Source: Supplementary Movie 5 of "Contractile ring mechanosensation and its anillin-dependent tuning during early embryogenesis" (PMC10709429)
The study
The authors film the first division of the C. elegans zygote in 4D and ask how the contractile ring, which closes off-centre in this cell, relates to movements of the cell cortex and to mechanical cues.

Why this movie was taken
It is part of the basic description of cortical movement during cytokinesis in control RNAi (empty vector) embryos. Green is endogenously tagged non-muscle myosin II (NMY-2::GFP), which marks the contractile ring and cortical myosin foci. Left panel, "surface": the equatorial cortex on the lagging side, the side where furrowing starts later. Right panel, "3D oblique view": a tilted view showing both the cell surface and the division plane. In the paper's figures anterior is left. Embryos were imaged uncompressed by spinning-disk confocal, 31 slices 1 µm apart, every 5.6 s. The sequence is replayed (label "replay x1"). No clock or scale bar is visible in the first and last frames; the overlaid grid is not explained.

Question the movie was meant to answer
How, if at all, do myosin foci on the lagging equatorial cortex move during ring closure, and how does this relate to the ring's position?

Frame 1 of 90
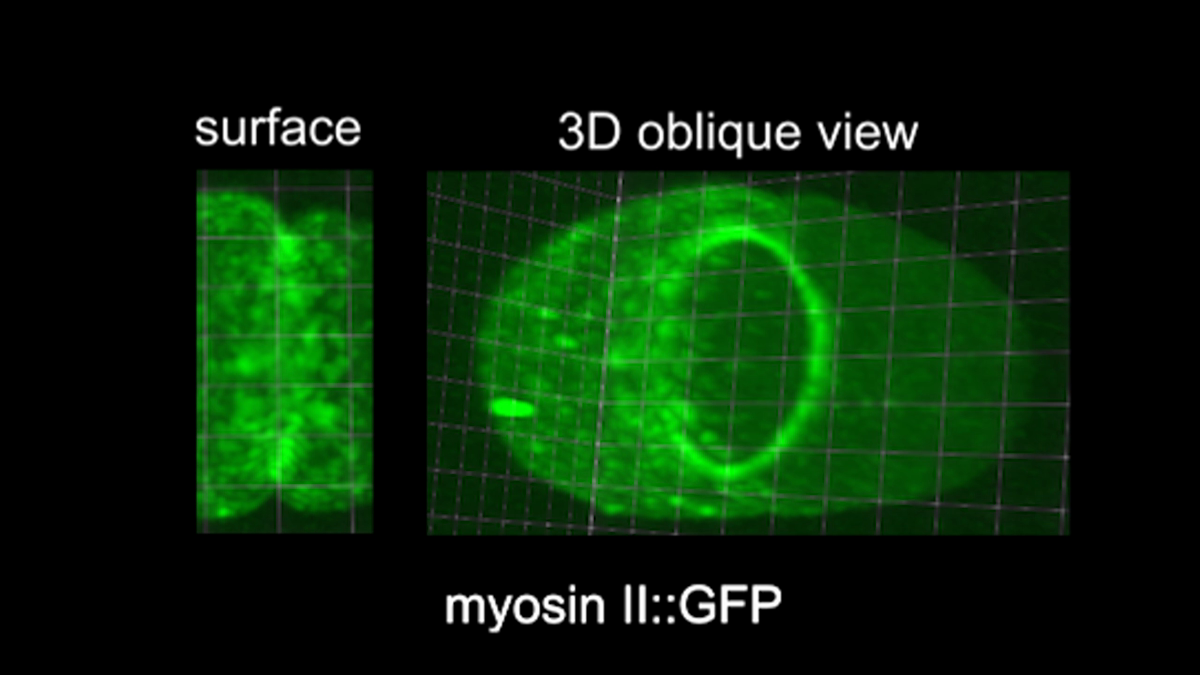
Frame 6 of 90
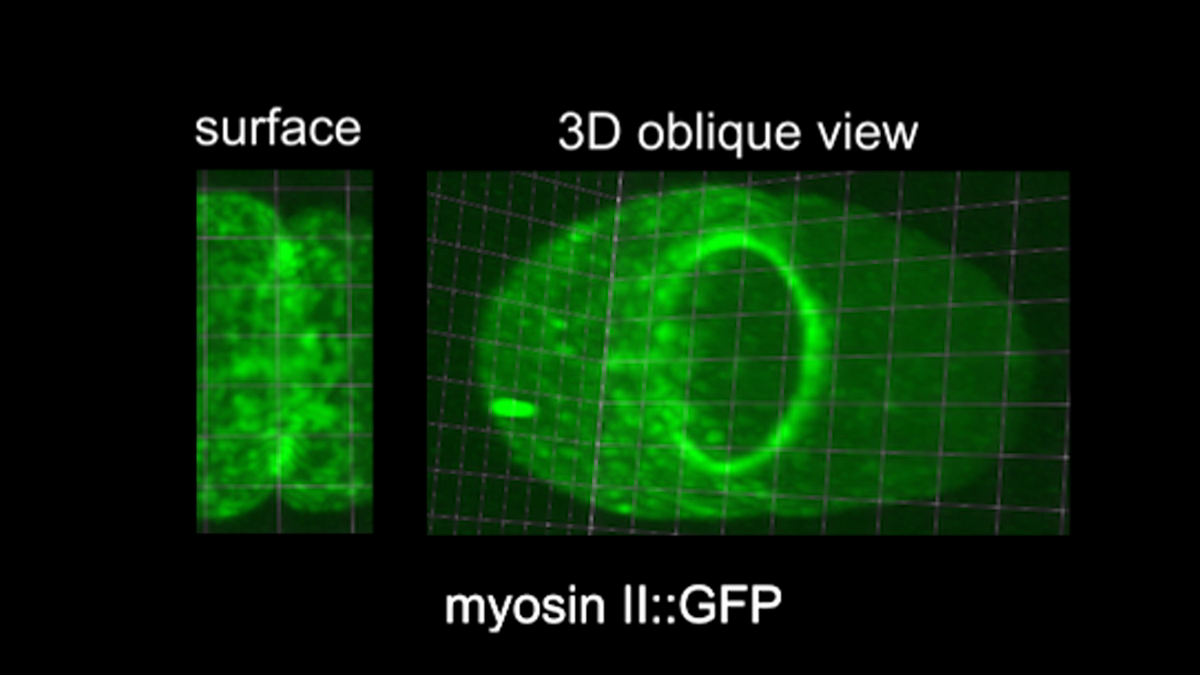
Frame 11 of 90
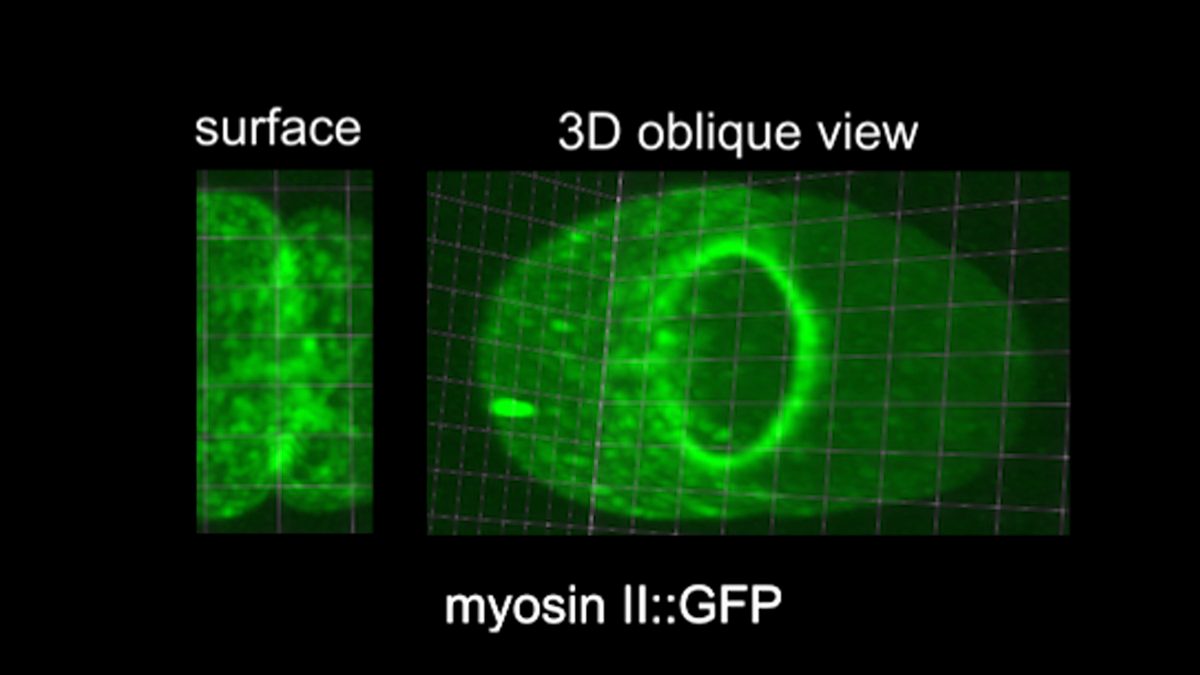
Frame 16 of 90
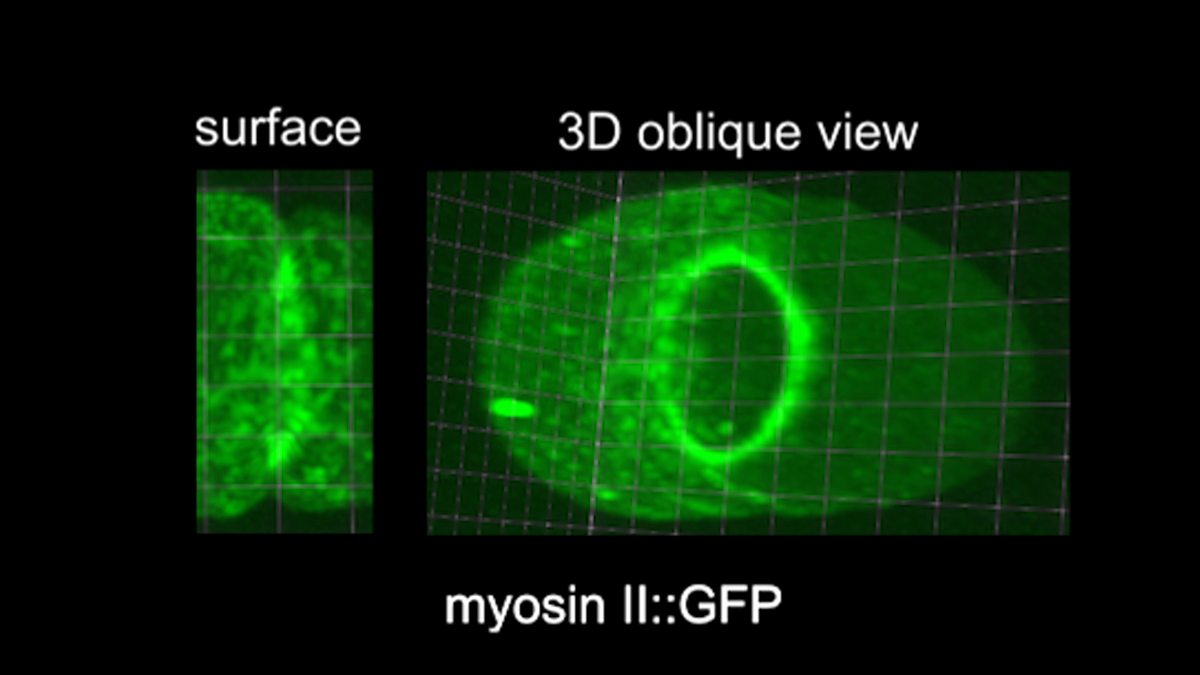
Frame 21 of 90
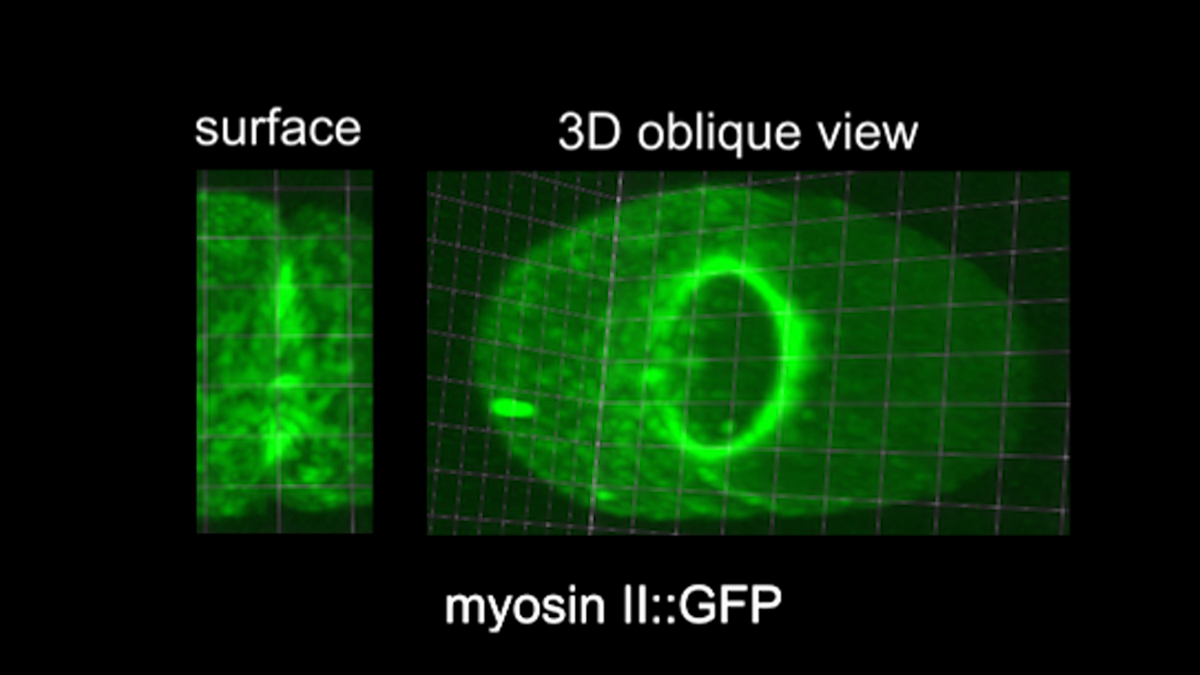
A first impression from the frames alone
The ring constricts while its lagging part is still an uneven, gapped array. Seen: from the first step the leading arc and both flanks move inward although the lagging equator holds only separate foci. In frames 21-26 weak stretches still flank the bright lagging focus. Established: ring tension is usually pictured in a continuous loop, though arcs can contract if their ends are anchored. Inference: the patchy lagging cortex may act as a deformable anchor that yields and flows, so that its mechanical resistance, and not only the arc's strength, would shape the eccentric closure. Actin or other crosslinkers could bridge gaps that myosin does not show.

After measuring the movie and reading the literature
Ring shrinks one-sidedly while lagging side stays patchy
In one dividing worm egg the strong side and flanks of the contractile ring move inward for about 28 seconds while the weak side stays put as a patchy strip of cortex being squeezed together, which the authors already describe; whether the ring is actually interrupted there was not tested.

Untested first: no movie here images actin, anillin or tension, so whether the lagging part of the ring is mechanically interrupted cannot be judged.

The evidence is one embryo and six images over about 28 seconds (interval). The surface panel matches Movie 2's lagging view (correlation 0.89-0.92 against about 0.5 for the leading view), so Movie 2 is not a repeat. The clip falls at roughly 101-129 s (inferred) and is shown in Fig. 3c. It starts with the ring already closing.

In this embryo the leading edge moves in 27 px and the flanks 33 and 25 px, while the lagging edge does not move inward. The lagging equator is a series of bright patches that equal strips of neighbouring cortex lack. Clipping exaggerates the contrast, and at first the flanks, not the leading arc, are brightest.

'Gapped' is too strong. At six of six time points the dimmest equatorial point was brighter than the dimmest point of either neighbouring strip, so dim stretches carry ordinary cortical myosin. Cortex converges there and the middle brightens from 134 to 180. Against simple filling, the strip's relative unevenness hardly changes, its minimum dips again in the last image, the flow is lopsided, and neighbouring anterior cortex moves similarly. Movie 2 then shows one coherent line by about 140 s by a fixed threshold, although two off-equator comparisons leave some stretches dim.

In the one independent end-on view, Movie 1, the lagging arc is thin but continuous. It is measured later in closure, through a slab about 10 µm wide, and it does not brighten.

The best reading, about 75%, is a complete but unequal ring whose lagging cortex is squeezed along the circumference before it furrows. The paper says this of this movie, cites a structurally asymmetric ring and proposes a tug-of-war with contractile cortex.

That lagging mechanics shapes ring position is supported by the source's act-2 and bead experiments, not by this movie. That it limits constriction rate is opposed by cortical cuts, made on anterior cortex, and by unslowed act-2 rings. The remaining idea, an open arc held by a yielding anchor, I did not find in the parts I read. It resembles the anchored open band of zebrafish, and has no direct test here.

Figures 1, 2 and 5-8 were read as legends only. I score this low: seen accurately, overstated, and already the paper's own result.

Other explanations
(1) Open arc with ends held by a yielding lagging cortex (first reader). For: discrete bright runs; inflowing cortex. Against: dim stretches carry ordinary cortical myosin at 6 of 6 time points; continuous end-on band in 1 of 1. Untested; about 10%.
(2) Lagging resistance limits constriction RATE. Against: cuts parallel (0.18 µm/s) or perpendicular (0.19 µm/s) to the ring do not raise the rate above 0.22 µm/s; act-2 rings are not slowed. Those cuts were on anterior cortex, not the lagging equator. Under 5%.
(3) Lagging mechanics sets ring POSITION. For, from the source: cortical contraction in act-2 halts the nearby edge; two adhesive beads induce eccentric closure in isolated AB cells, one bead not significantly. Compatible with the best explanation; the supported part of the reader's inference. Not tested in this movie.
(4) Anillin limits RhoA output differently at the two edges: compatible biochemical contributor, not separable here.
(5) Display effects (clipping, oblique angle, overlaid cortex, slice stepping): explain part of the smooth-versus-patchy contrast, not the edge displacement or off-equator difference. About 5-10% as the whole explanation of unevenness.

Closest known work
Nearest: PMC10709429 (opened, source): same movie, same flow, same compression idea; does not call the ring gapped or the cortex an anchor. Left as new: only the untested open-arc wording.
PMC6063732 (passages read): same cell; asymmetric closure, top/bottom flow difference, cuts do not change closure rate. Differs: no lagging continuity test; cuts on anterior cortex.
PMC12013513 (passages read): same cell; ring components unequal around the ring, anillin regulated differently at the two edges. Differs: biochemical cause.
PMC12916326 (passages read): zebrafish; a truly open actin band ingresses because it is anchored along its length by stiff cytoplasm, tested by repeated cuts. Same principle as the anchored arc; different organism, geometry and anchor.
PMC6803361 (not opened, abstract): rotational flow in compressed embryos. Laser-made ring gaps in C. elegans (Silva and colleagues) is recalled from memory only; the search did not return it.

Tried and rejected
First pixel script failed on an import; first surface crop missed the panel, redone in a check. The wide-band gap measure (75 px) takes a maximum over a wide area and wanders off the equator; its CV rises, against filling, and is reported, but the narrow strips with off-equator controls are preferred. Movie 1 lagging values at frames 60-110 are affected by a caption spike near 90 degrees, so the minimum and CV are quoted only from frames 115-120. The Movie 2 fixed-window dim fraction is confounded by the shortening line; the off-equator reference in frames 60-70 of a check is inflated, so the fixed threshold is preferred. All are reported.

